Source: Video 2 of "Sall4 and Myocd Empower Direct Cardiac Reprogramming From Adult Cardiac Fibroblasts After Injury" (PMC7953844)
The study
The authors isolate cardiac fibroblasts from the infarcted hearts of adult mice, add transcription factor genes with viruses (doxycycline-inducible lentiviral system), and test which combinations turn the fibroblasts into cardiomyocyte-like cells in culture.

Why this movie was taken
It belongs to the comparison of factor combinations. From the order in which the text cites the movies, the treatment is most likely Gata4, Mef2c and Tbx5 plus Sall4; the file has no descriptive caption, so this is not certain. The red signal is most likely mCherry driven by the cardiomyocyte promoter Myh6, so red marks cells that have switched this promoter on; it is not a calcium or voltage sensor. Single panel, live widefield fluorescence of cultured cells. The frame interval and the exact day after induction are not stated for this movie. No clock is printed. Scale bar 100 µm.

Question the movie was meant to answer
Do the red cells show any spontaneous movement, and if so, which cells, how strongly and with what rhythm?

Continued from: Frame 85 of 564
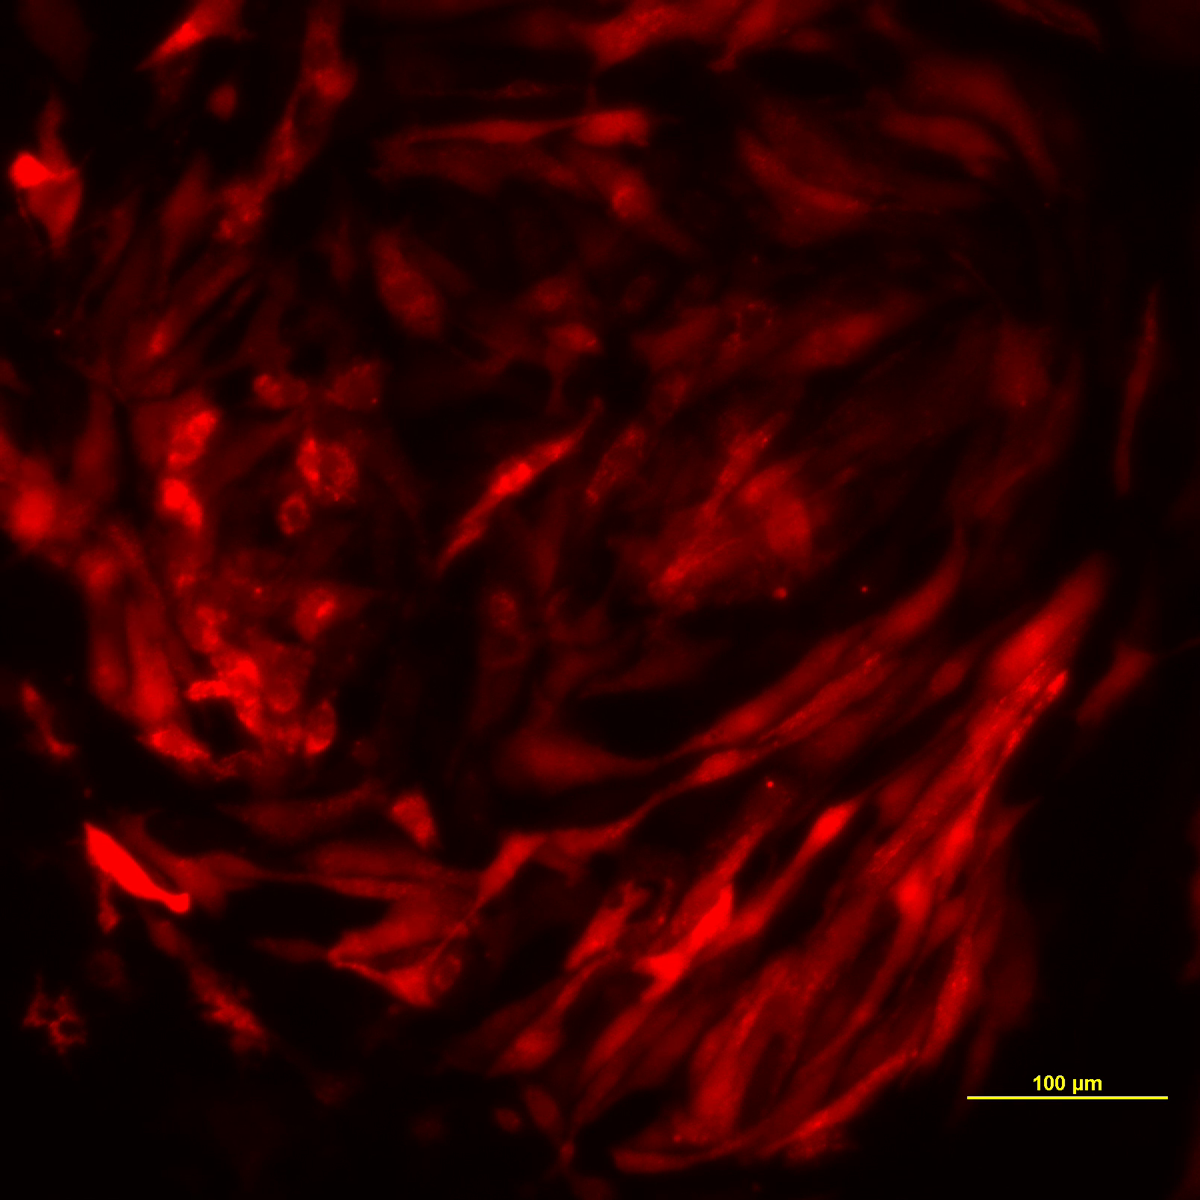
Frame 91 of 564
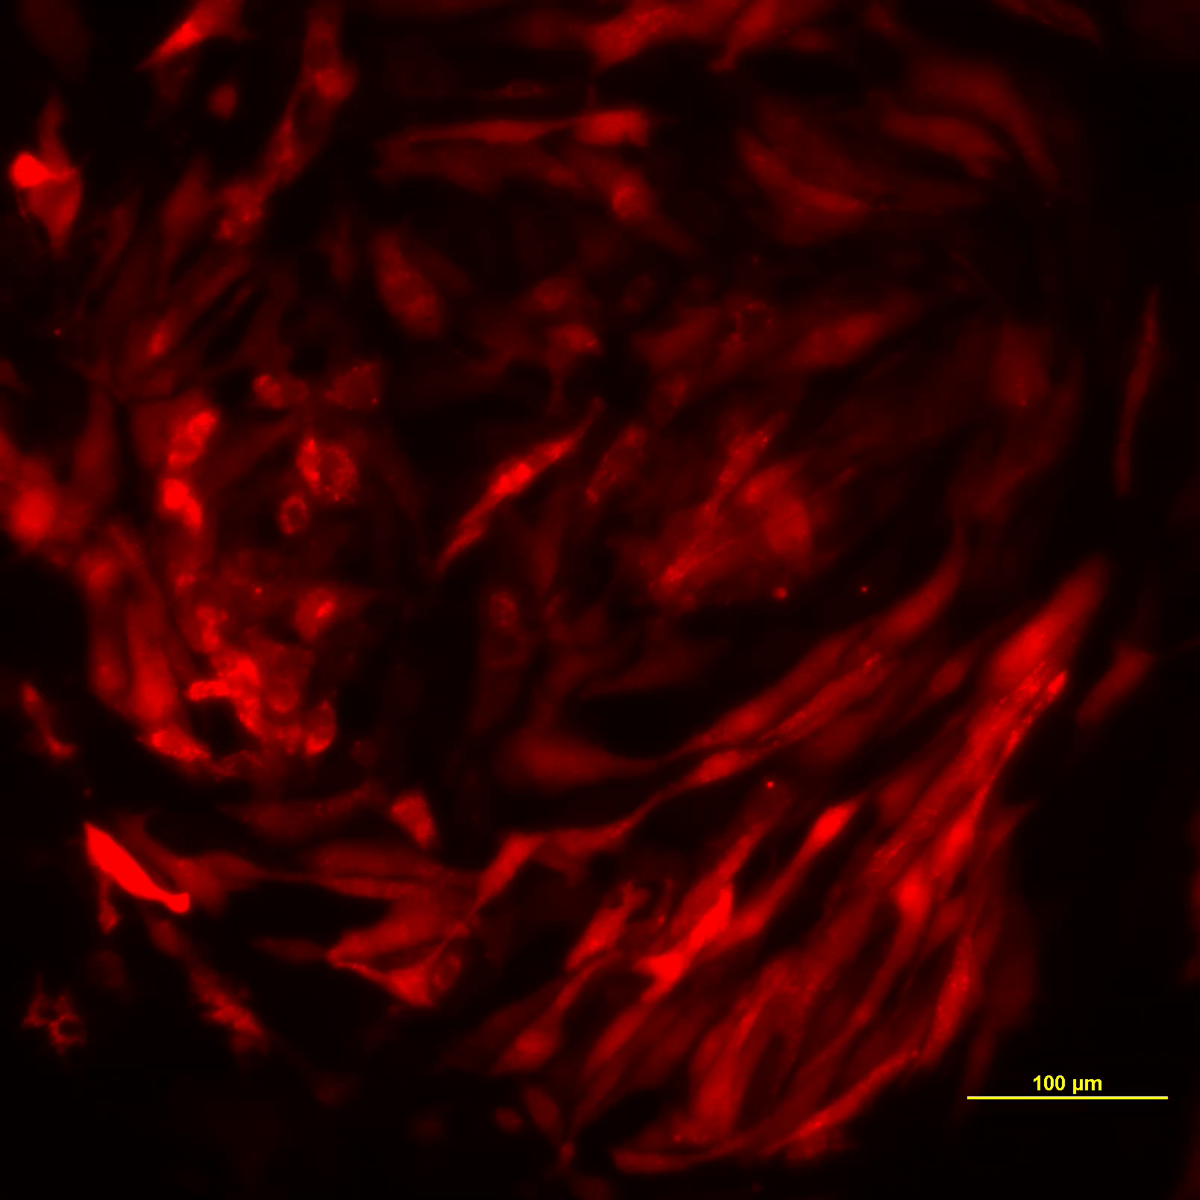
The left-hand cells are still in their contracted position at frame 91, while the rest of the patch is at rest. The file repeats one picture from frame 84 to frame 92, so this is the same moment as before: the ring-shaped cells remain drawn toward the dense cluster, and the margin cells remain drawn inward. The length of their contraction cannot be read from the repeat.

The central granular cell, its vesicle-like spot, the upper-right cells and the parallel bundle have all returned to within a few tenths of a micrometre of their starting positions. Such full elastic return argues against lasting adhesion slip and shows that their anchorage survived the pull. At this moment the two groups are in opposite phases, with the left contracted and the centre relaxed. A single syncytium with fast conduction would look synchronous at this sampling, so coupling between the groups is probably weak, slow or absent.

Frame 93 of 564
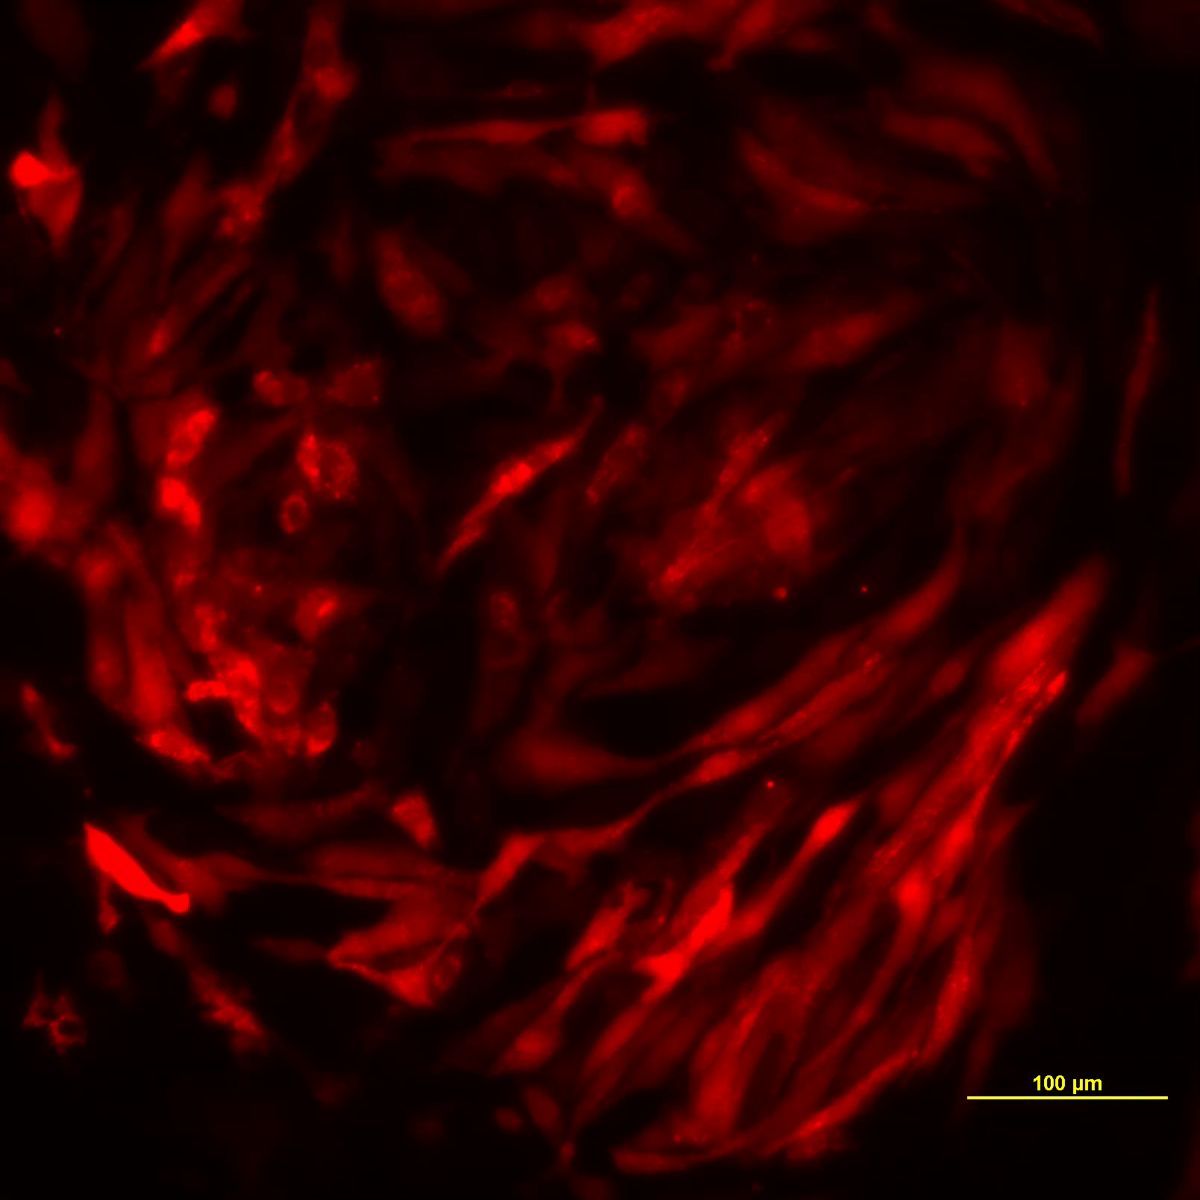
The left-hand cells relax at frame 93. The granular ring-shaped cell and the small ring move back up, away from the dense cluster, to within a few tenths of a micrometre of their resting positions, completing a second group's cycle of contraction and release. Myosin letting go of actin as calcium falls would give this recoil, with stretched neighbours and adhesions supplying the restoring force.

At the same moment a third set of cells pulls. Along the top of the patch, the long bright cell and those above it shift by about 0.6 to 1 µm, and cells in the upper left shift by nearly 1 µm. The centre and the parallel bundle stay at rest. The order so far is bundle end, centre, left, then top, each about a picture or two after the last. That could be one slow, winding wave of excitation or several independent foci; one pass cannot separate them, and only repetition in the same order would favour a wave.

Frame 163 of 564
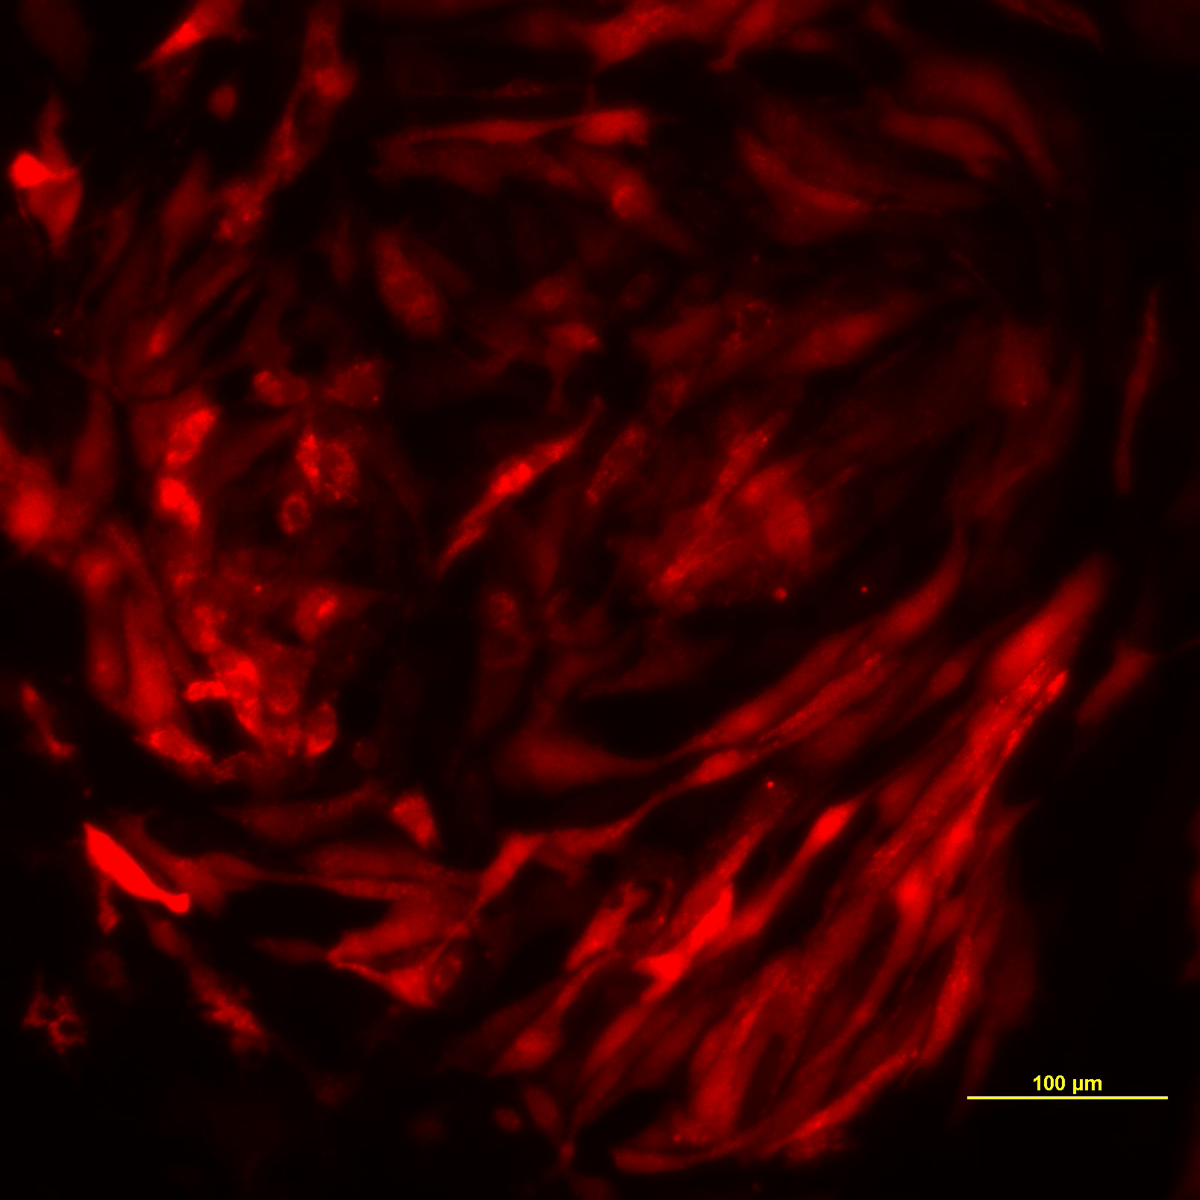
The patch settles into a long rest, the first one between contractions. The top and upper-left cells that were pulling at frame 93 are nearly back by frame 102, and from then to frame 163 the centre, the upper-right cells, the parallel bundle and the crowded left-hand cluster stay within about 0.1 to 0.2 µm of rest. Every picture in this stretch shows the same, so no contraction as large as the earlier ones is hidden between samples.

The one exception is a rounded cell at the left margin, which shifts by about 1 µm between frames 121 and 148 and then returns. Its neighbours do not join, so it may be contracting alone or changing shape.

The cells keep their Myh6 reporter signal while idle, as expected of a promoter reporter. The rest is much longer than the two or three pictures each region spent contracted. Probably no cell depolarizes far enough to trigger the next beat until a slow pacemaker, or a chance calcium release, brings one to threshold.

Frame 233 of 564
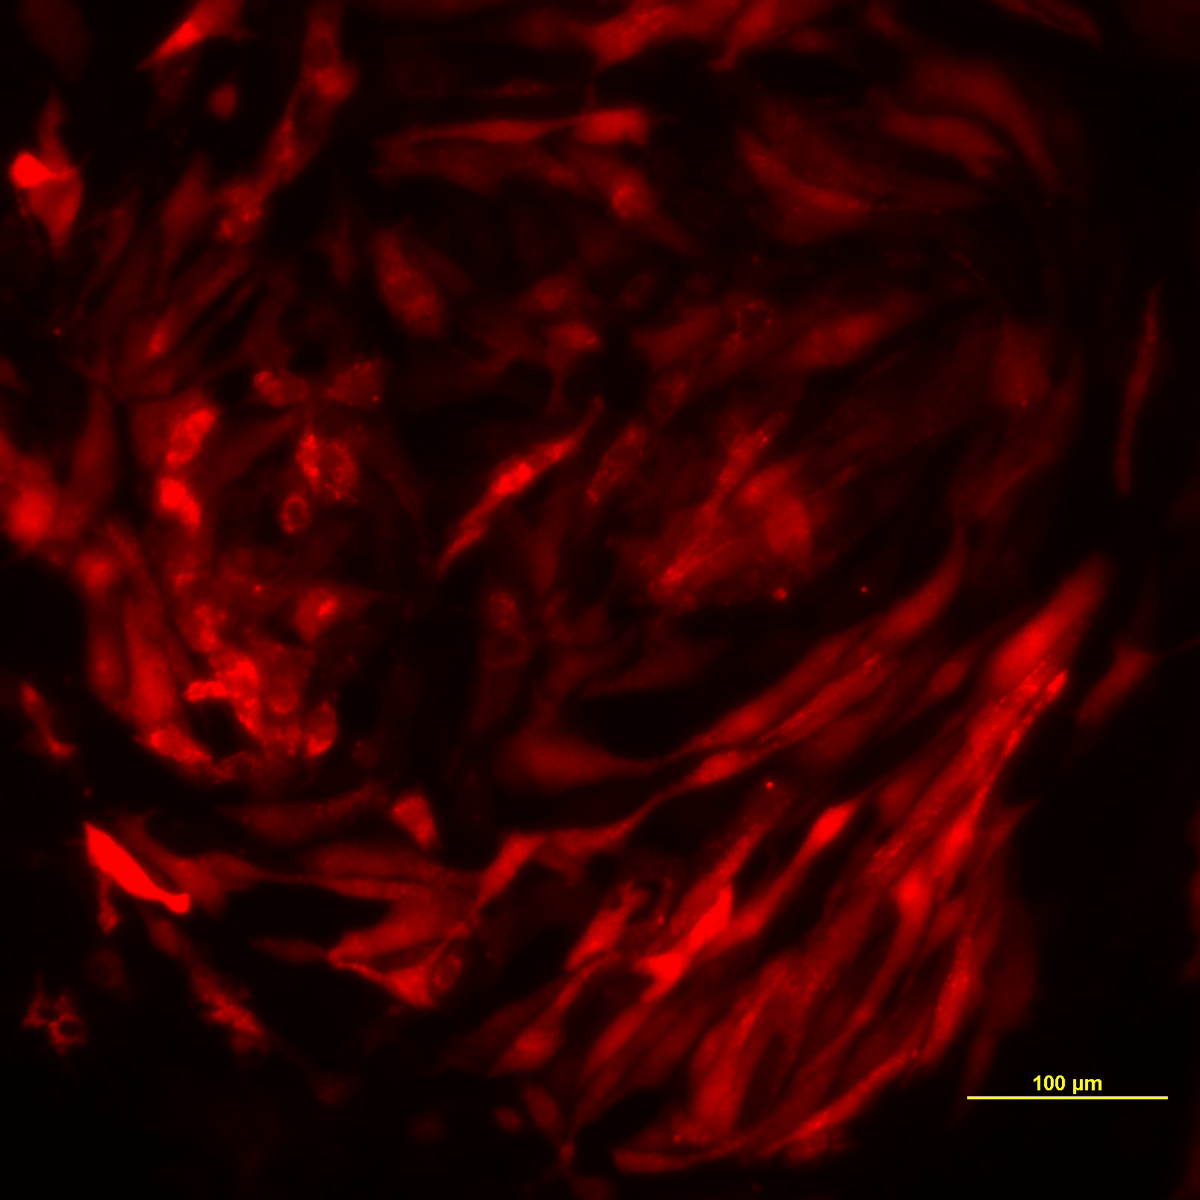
The main contractile groups stay at rest through frame 233, but small groups at the edge fire on their own. The rounded cell at the left margin shifts by about 1 µm again from frame 204 and returns by about frame 232. From frame 223 to 231, cells in the upper left and at the top edge move by about 0.7 to 0.8 µm, the same cells that moved at frame 93, and they also relax. The centre, the upper-right cells and the left-hand cluster do not follow.

A local pull that does not spread suggests poor electrical coupling across the patch, or cells beyond the pulling group that are refractory or not excitable. Reporter-negative fibroblast-like cells in between could block spread, since coupled myofibroblasts slow conduction in cardiomyocyte layers (PMC10920281), but they are not visible here.

Myh6 promoter activity is thus joined to movement in several places, each with its own timing. The long rest of the central cells now far exceeds their time contracted.

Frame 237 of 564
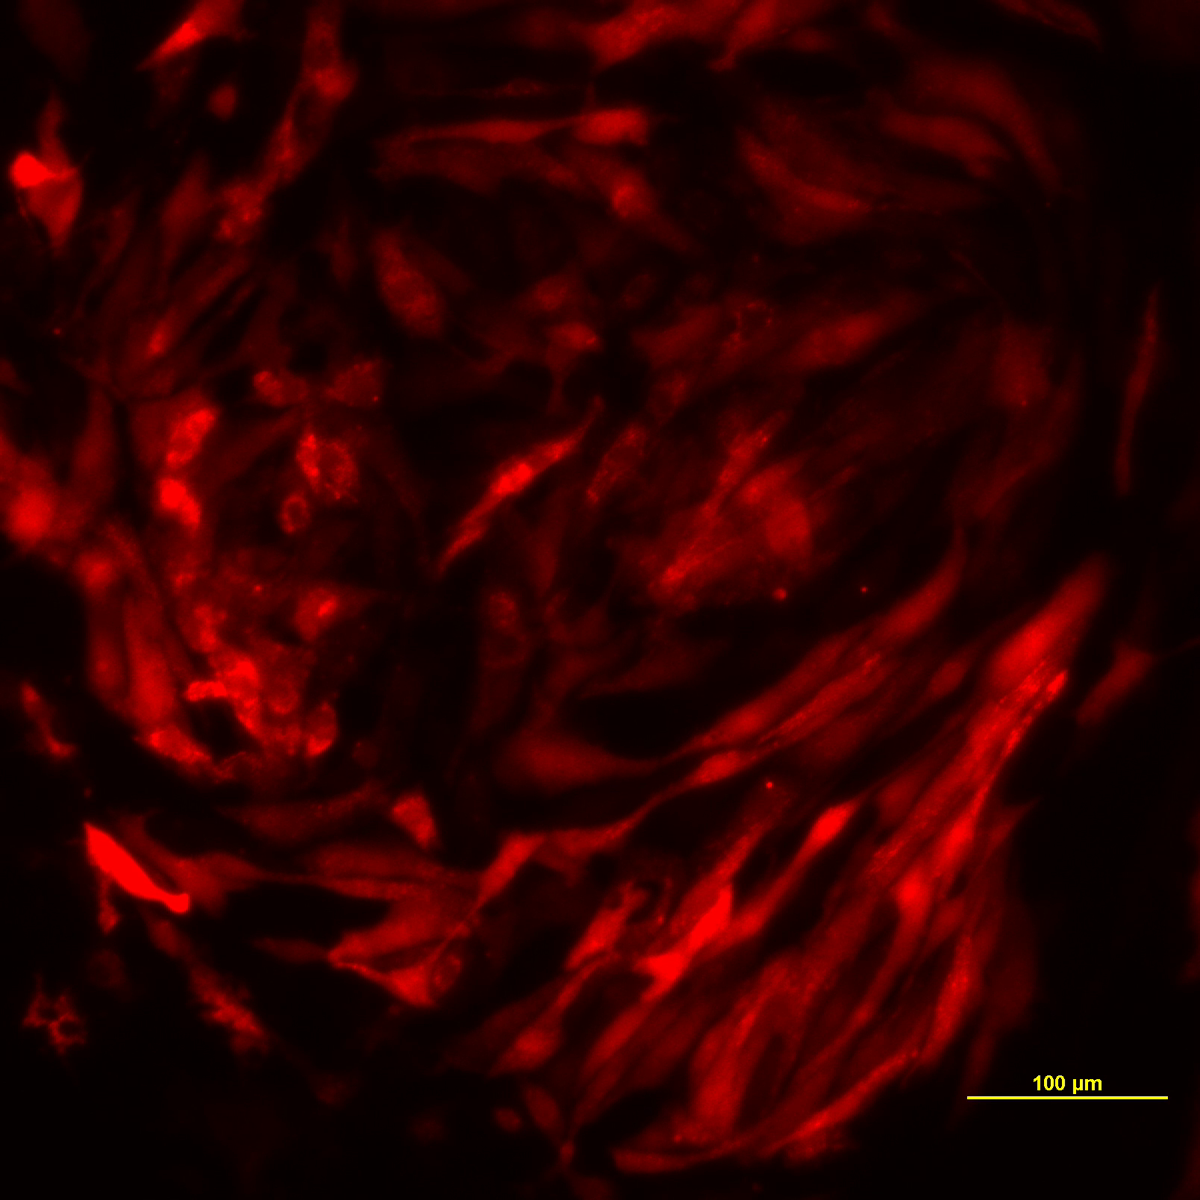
The cells remain at rest through frame 237. The parallel bundle keeps its length to within about 0.2 µm, and the central granular cell, the upper-right cells and the crowded left-hand cells hold their resting positions. The upper-left and top-edge cells have also relaxed from their small pull at frame 223.

This short stretch adds little, because the file shows a single picture from frame 232 to frame 240, so frames 233 to 237 are one moment and not five independent looks. Cells deep in the bundle differ from rest by a barely measurable amount, too little to tell a beginning pull from noise. The bundle is at rest or under steady tension, which outlines alone cannot distinguish. It did shorten weakly around frames 56 to 74, so its present stillness is the pause between contractions rather than a lack of working contractile machinery.

